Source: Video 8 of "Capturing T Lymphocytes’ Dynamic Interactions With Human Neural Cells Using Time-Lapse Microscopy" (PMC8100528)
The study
The authors place activated human CD8+ T cells from healthy blood donors on cultures of primary human fetal astrocytes or neurons, film them for 2 h, and track how individual T cells move and interact with the neural cells.

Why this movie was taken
It is a close-up example for one of several T cell behaviour categories that the authors assigned by eye from cell shape and movement on astrocytes. T cells were activated for 5 days with anti-CD3/anti-CD28 and labelled with CFSE (green); astrocytes were labelled with Cell Tracker Orange CMRA (magenta, shown as a transparent surface). Both are computer-reconstructed 3D surfaces from deconvolved spinning disk confocal stacks (21 z-slices), not raw fluorescence. Single panel, tilted 3D view. One image per min over 10 min; the printed clock runs from 93 to 103 min. Gridlines 10 µm. Whether these astrocytes were untreated or IL-1β-treated is not stated.

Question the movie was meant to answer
What shapes do the T cells take, and how do they move and contact the astrocytes over these minutes?

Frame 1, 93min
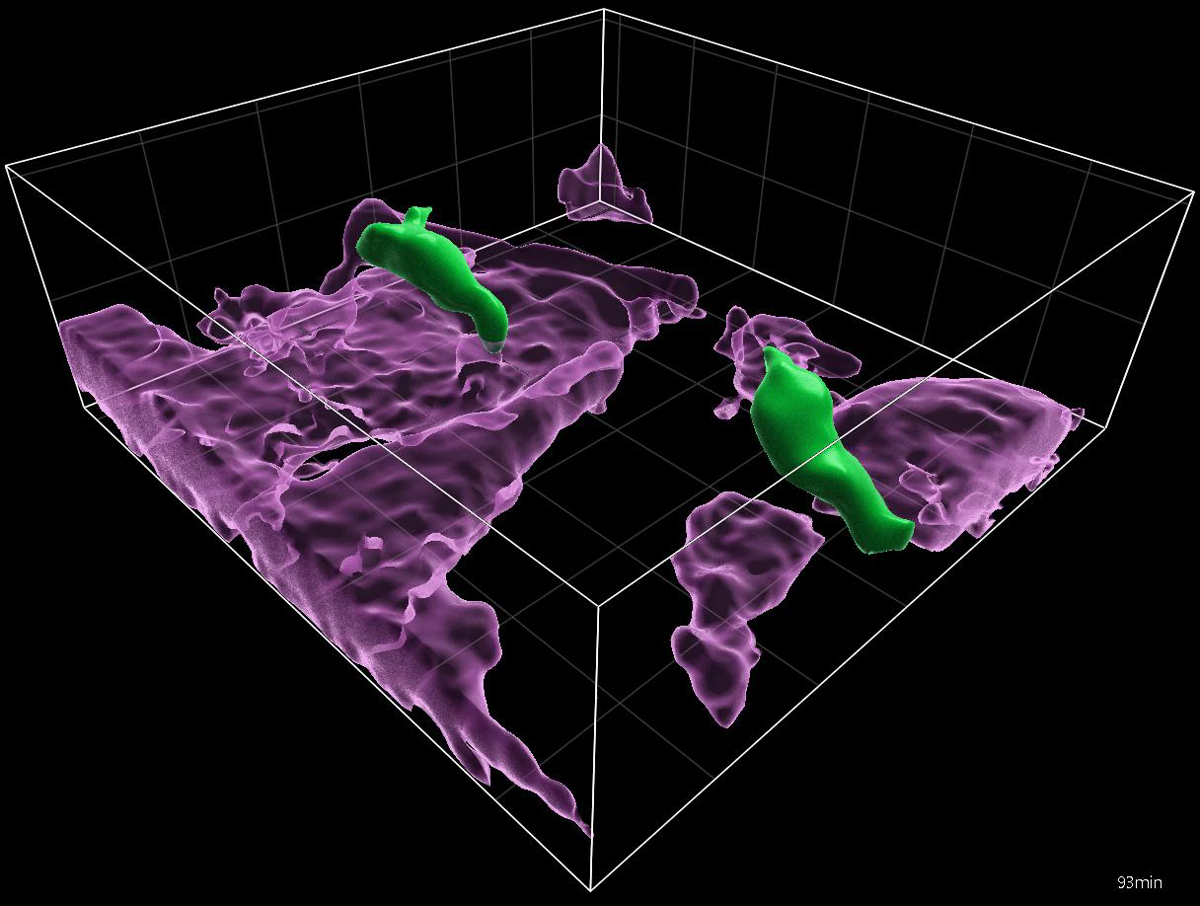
Two activated human CD8+ T cells are meeting a culture of fetal astrocytes, and the movie asks how they shape themselves, move and make contact. Activated T cells typically crawl by polarising: actin polymerisation pushes out a leading edge, while myosin contraction squeezes the cell body and rear forward. In other systems, LFA-1 on the T cell binding ICAM-1 on its partner supplies grip, and antigen recognition can stop the cell and round it against its target. Here the T cells were activated through CD3/CD28, so nothing shows that they recognise an astrocyte antigen.

Both T cells are already strongly elongated, so their cytoskeletons are polarised rather than resting and round. One lies along the broad astrocyte sheet, bent, with a small protrusion at one end. Its narrow other end dips behind a raised fold of astrocyte about 5 µm wide, and the tip shows through that fold, the best sign of true contact in this frame. The other has a bulky body, probably holding the nucleus, and a narrower extension with a flared tip beside a smaller astrocyte; its opposite, pointed end lies near another astrocyte fragment. That flared tip could be a leading lamellipodium or an adhering uropod, and one frame cannot say which. The apparent gaps between astrocytes may hold thin processes that the surface reconstruction missed.

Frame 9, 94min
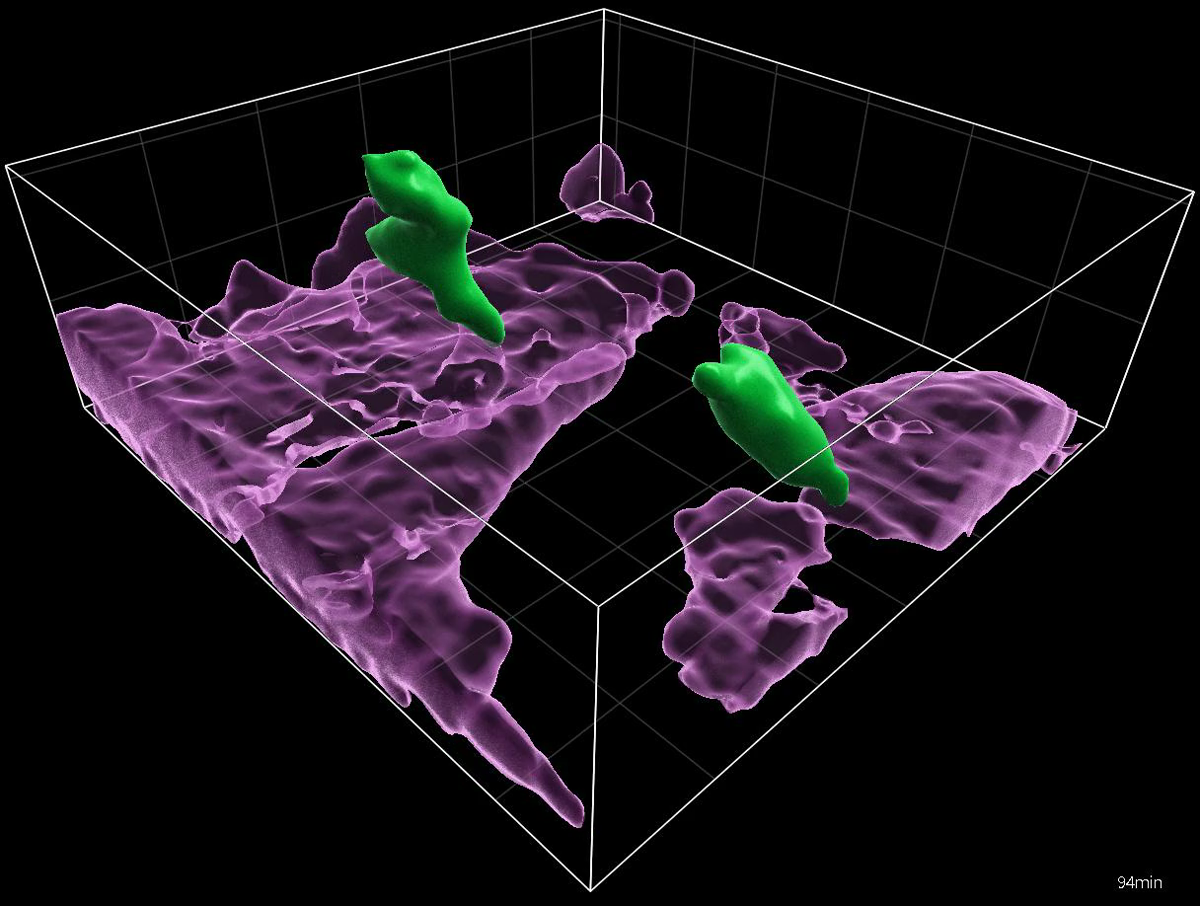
The two T cells are now using their polarity differently: one crawls while the other stays tethered and reshapes. The T cell in the gap between astrocytes pulls in its narrow, flared end, while its bulky end advances several micrometres toward the open space and divides into two blunt lobes. That settles the earlier question for now: the flared tip behaved as a trailing uropod, not a leading lamellipodium. Probably actin is pushing the lobes out while myosin contraction at the rear releases and retracts the tail.

The T cell on the broad astrocyte sheet keeps its narrow end at nearly the same spot on the astrocyte surface, while its free end swings upward or farther back and forks into two thick lobes. The fixed end suggests local adhesion, perhaps through integrins, with the free end probing. Nothing shows an antigen-driven stop, since the cell has not rounded. The astrocytes' small outline changes may be reconstruction noise.

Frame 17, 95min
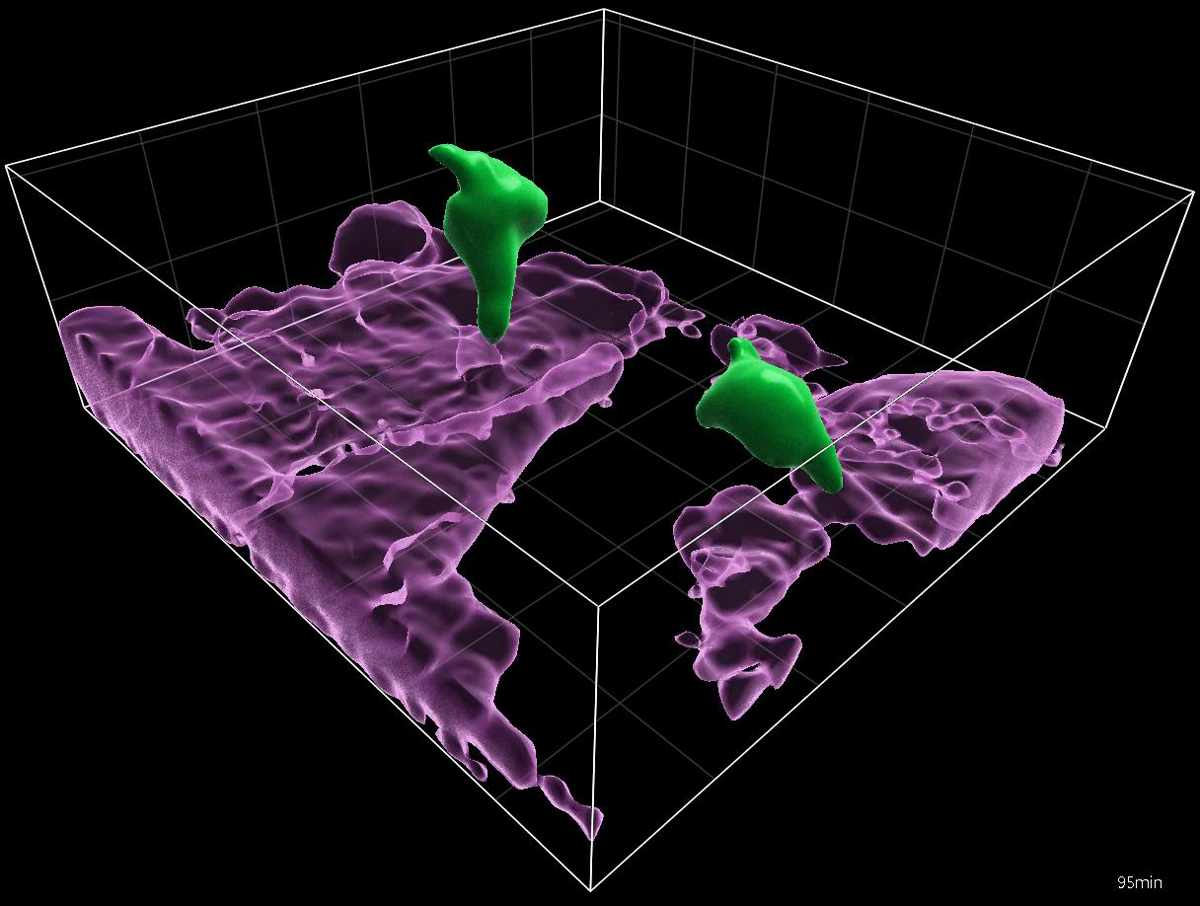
Both T cells are now reshaping around a held narrow end, so the contrast drawn a minute ago between a crawling cell and a tethered one has weakened. The T cell on the broad astrocyte sheet pivots about its foot: the narrow end stays at almost the same place on the astrocyte, while the body swings across by about a cell width and appears to stand more upright. Its two thick lobes are replaced by a slim protrusion at the free end and a bulge on the opposite flank. A foot that holds through such a swing strengthens the case for local adhesion. The free end is probably remodelling its actin cortex quickly, with no stable leading edge.

The T cell in the gap barely advances. Its front broadens, and one blunt lobe sharpens into a small projection toward a nearby astrocyte fragment, though overlap in this view does not prove contact. Its tapered rear stays put, perhaps because the uropod still adheres. The far astrocyte piece that vanishes probably dropped out of the surface reconstruction.

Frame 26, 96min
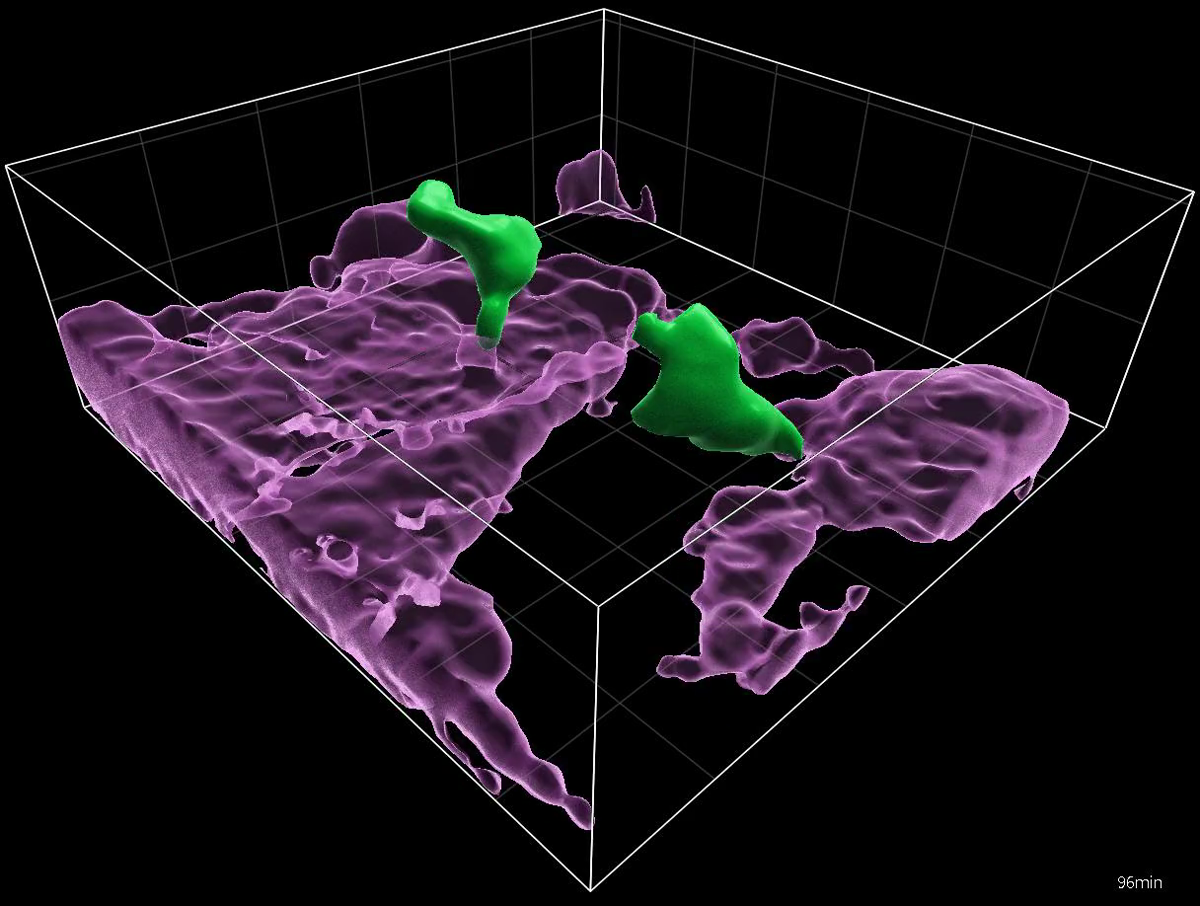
The T cell in the gap is crawling again, heading toward the broad astrocyte sheet. Its front moves several micrometres and spreads wide, with a blunt knob reaching the sheet's edge and a second, pointed corner beside it. Its tapered rear follows by a smaller distance, about 4 µm, so the rear hold seen a minute ago was brief. This fits a stepwise cycle, probably actin-driven spreading at the front followed by myosin-driven rear release. The cell turns away from the small astrocyte fragment its projection pointed at, so any contact there was not lasting. It may now span two astrocytes, though overlap in this tilted view could mimic touching.

The T cell on the sheet still keeps its foot in place, now for a third minute. Its slim protrusion becomes a thick, knob-ended arm, while the foot narrows into a neck, suggesting that cell contents shift into the arm. The foot's tip, which barely overlapped the raised astrocyte fold a minute ago, again shows through it as it did at the start. The tip is probably tucked slightly behind or into the fold, but surface smoothing could produce this without penetration.

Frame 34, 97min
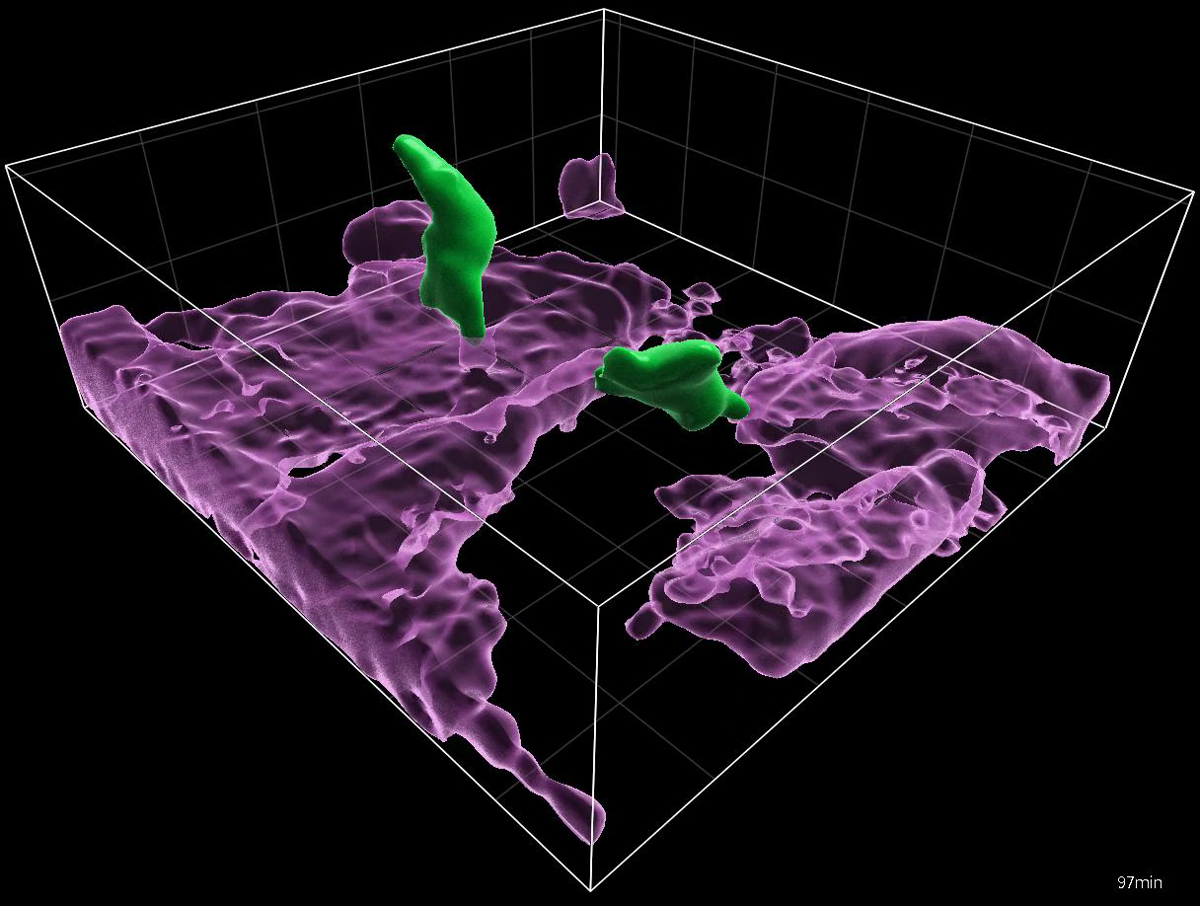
The T cell in the gap is completing the step it began a minute ago. Its long tapered rear shortens to a stub and moves about 5 to 6 µm toward the broad astrocyte sheet, while its front knob shifts along the sheet's edge. The body becomes more compact, fitting rear release and contraction, probably myosin-driven, after front spreading. The front and the stub both overlap astrocyte edges, so the cell may still bridge two astrocytes.

The T cell on the sheet straightens from a bent arm into a tall, tapering column. Its foot makes its first measurable move, about 2 µm, but stays behind the same raised astrocyte fold, which does not move with it. The hold is therefore local rather than a fixed point. The lower body thickens and the neck seen earlier largely disappears, suggesting that cell contents have shifted back toward the base. Local adhesion without a stable crawling direction remains the best reading, though axial blur may exaggerate the cell's height.

The astrocytes across the gap seem to gain large areas within a minute, too fast for plausible growth, so reconstruction probably missed astrocyte there earlier.

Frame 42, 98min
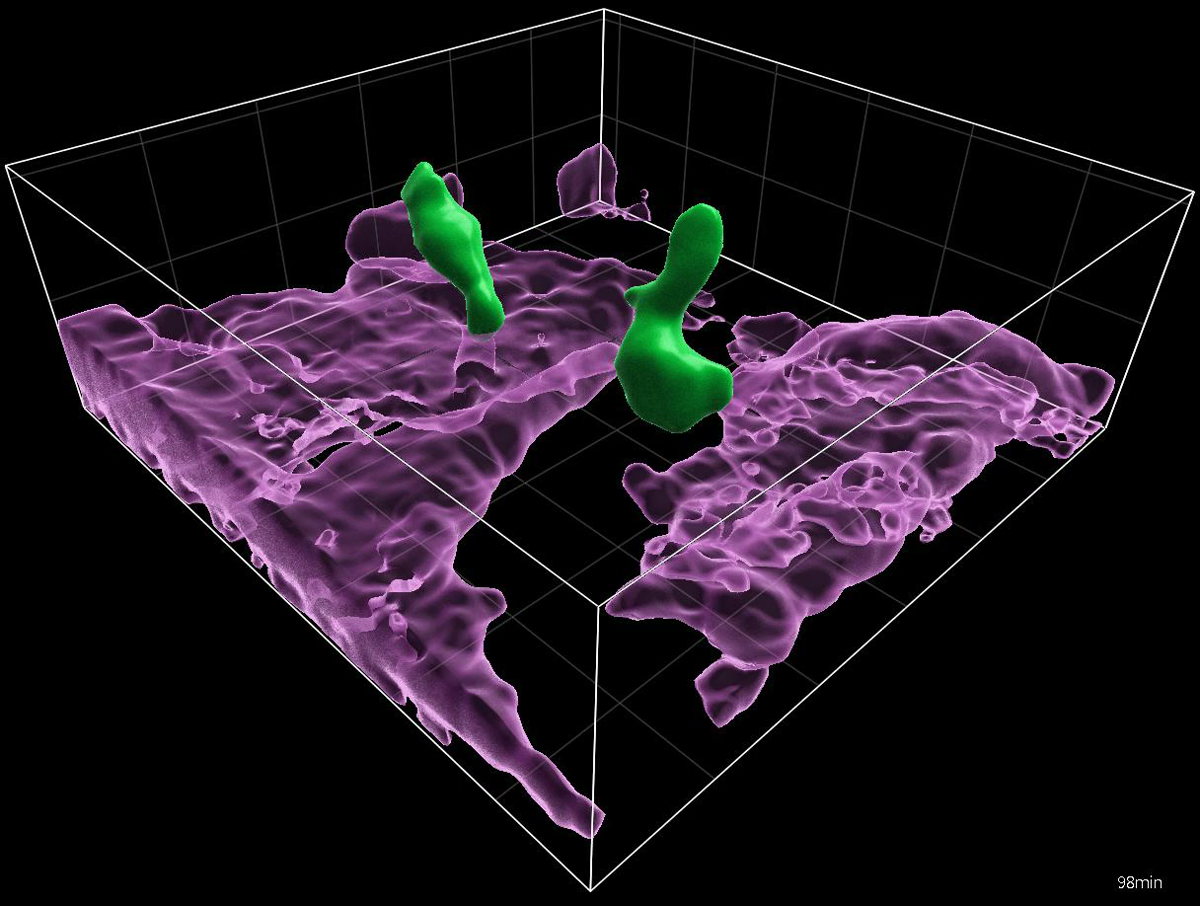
The T cell in the gap breaks off its advance and throws out a new arm, so its crawling polarity has not lasted. Within a minute it extends a thick, blunt process, probably 10 µm or more, upward or toward the back, while its body gathers into a bulky base. The knob at the broad astrocyte sheet's edge withdraws, and the rear stub becomes a blunt bulge that still overlaps the opposite astrocyte's edge. Probably a new actin-driven protrusion has outcompeted the old front, with cortical contraction pushing cytoplasm into it. The cell cannot plausibly gain this much volume so fast, so its orientation or segmentation exaggerates the growth.

The T cell on the sheet moves its foot by less than 1 µm, while its column shortens slightly and narrows just above a swollen foot. The foot still rests against the raised astrocyte fold that has been there since the start, so the fold is a lasting feature and could be a local attachment site. Dye bleed-through could in principle fake it, but the gap cell, labelled with the same dye, raises no such surface around itself.

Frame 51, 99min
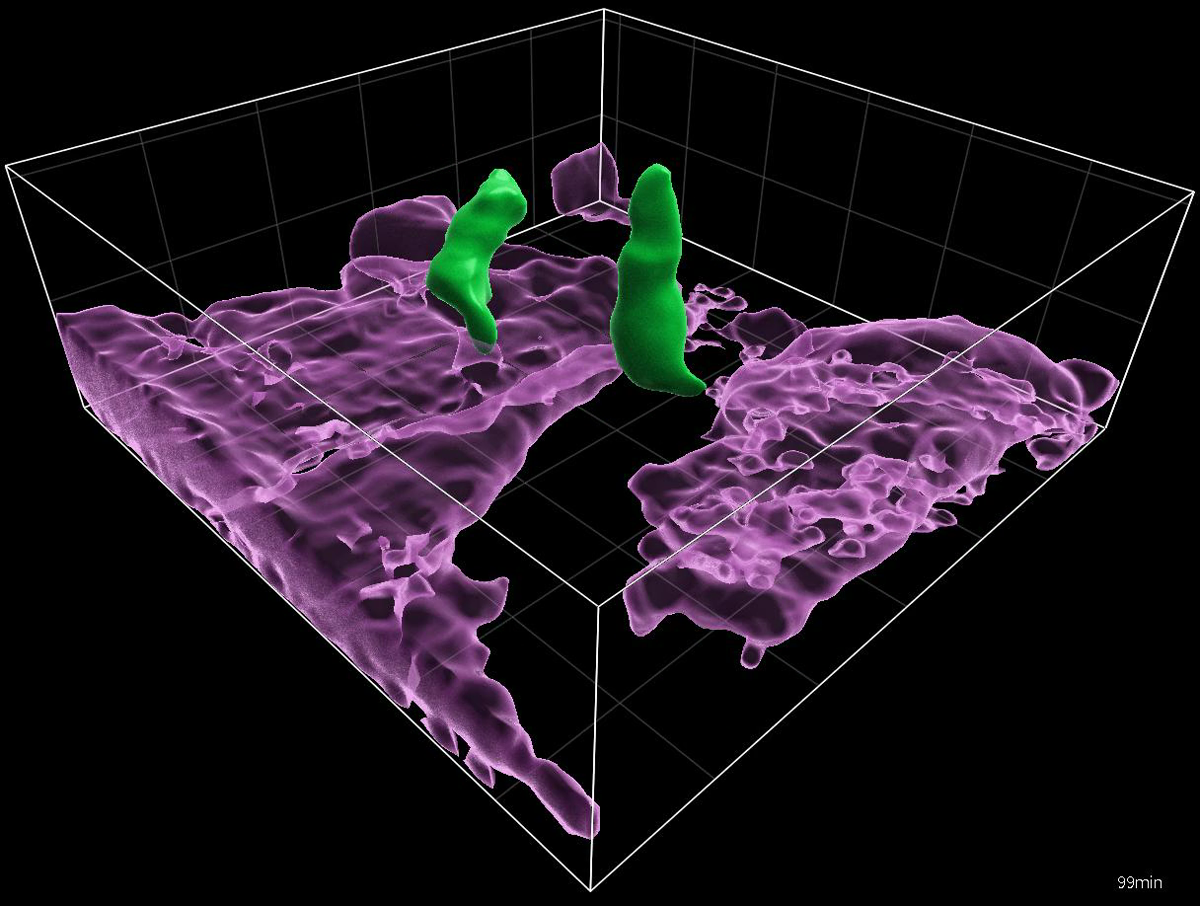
The T cell in the gap is committing to its new axis: the arm it threw out a minute ago now looks like its leading part. Its bulky base slims as the arm thickens and the side knob disappears, leaving a smooth, tapering column. Tip and base both shift several micrometres upward or toward the back. Probably cortical contraction, driven by myosin, is pushing cytoplasm into the arm. The base's blunt bulge is drawn into a thin tail pointing at the opposite astrocyte's edge, as expected if a uropod still adheres there while the body pulls away, though contact is unproven.

The T cell on the sheet swings its free end across by roughly 7 µm and bends at a lower flank bulge. Its foot, now narrow, slips about 2 µm back across the raised astrocyte fold, and its tip shows through it. The fold itself stays where it was. A fold that persists and does not follow the foot is unlikely to be surface noise or dye leaking from the T cell, although neither is excluded. The cell still probes from a local hold without rounding.

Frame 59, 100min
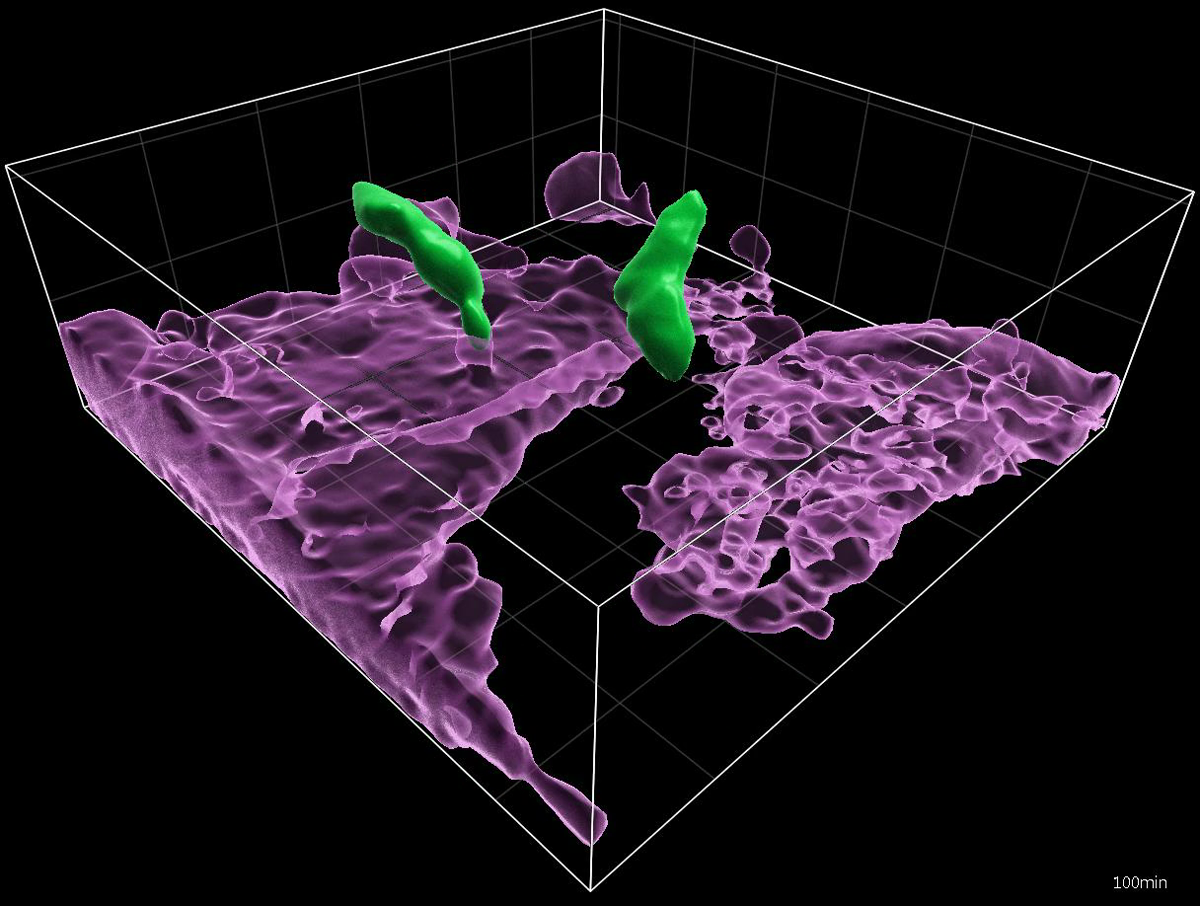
The T cell in the gap lets go of its last apparent hold on the opposite astrocyte, but does not turn that release into travel. Its thin tail is drawn into a blunt, tapered base that ends short of that astrocyte's edge, as expected if a uropod detached and retracted. The arm tips sideways and shortens, while the body kinks and a shoulder bulges toward the broad sheet. The commitment to a new axis I inferred a minute ago was therefore premature: the arm is probably another probing protrusion, with cortical contraction redistributing cytoplasm along the cell.

The T cell on the sheet makes its widest swing so far, its free end crossing by probably 10 µm or more while its foot holds for a seventh minute. The body straightens into a slanting rod, pinched just above a bead-like foot that still sits in the pedestal. A foot that survives such a reversal strengthens the case for firm local adhesion, perhaps integrin-based, although these surfaces cannot identify the adhesion molecule.

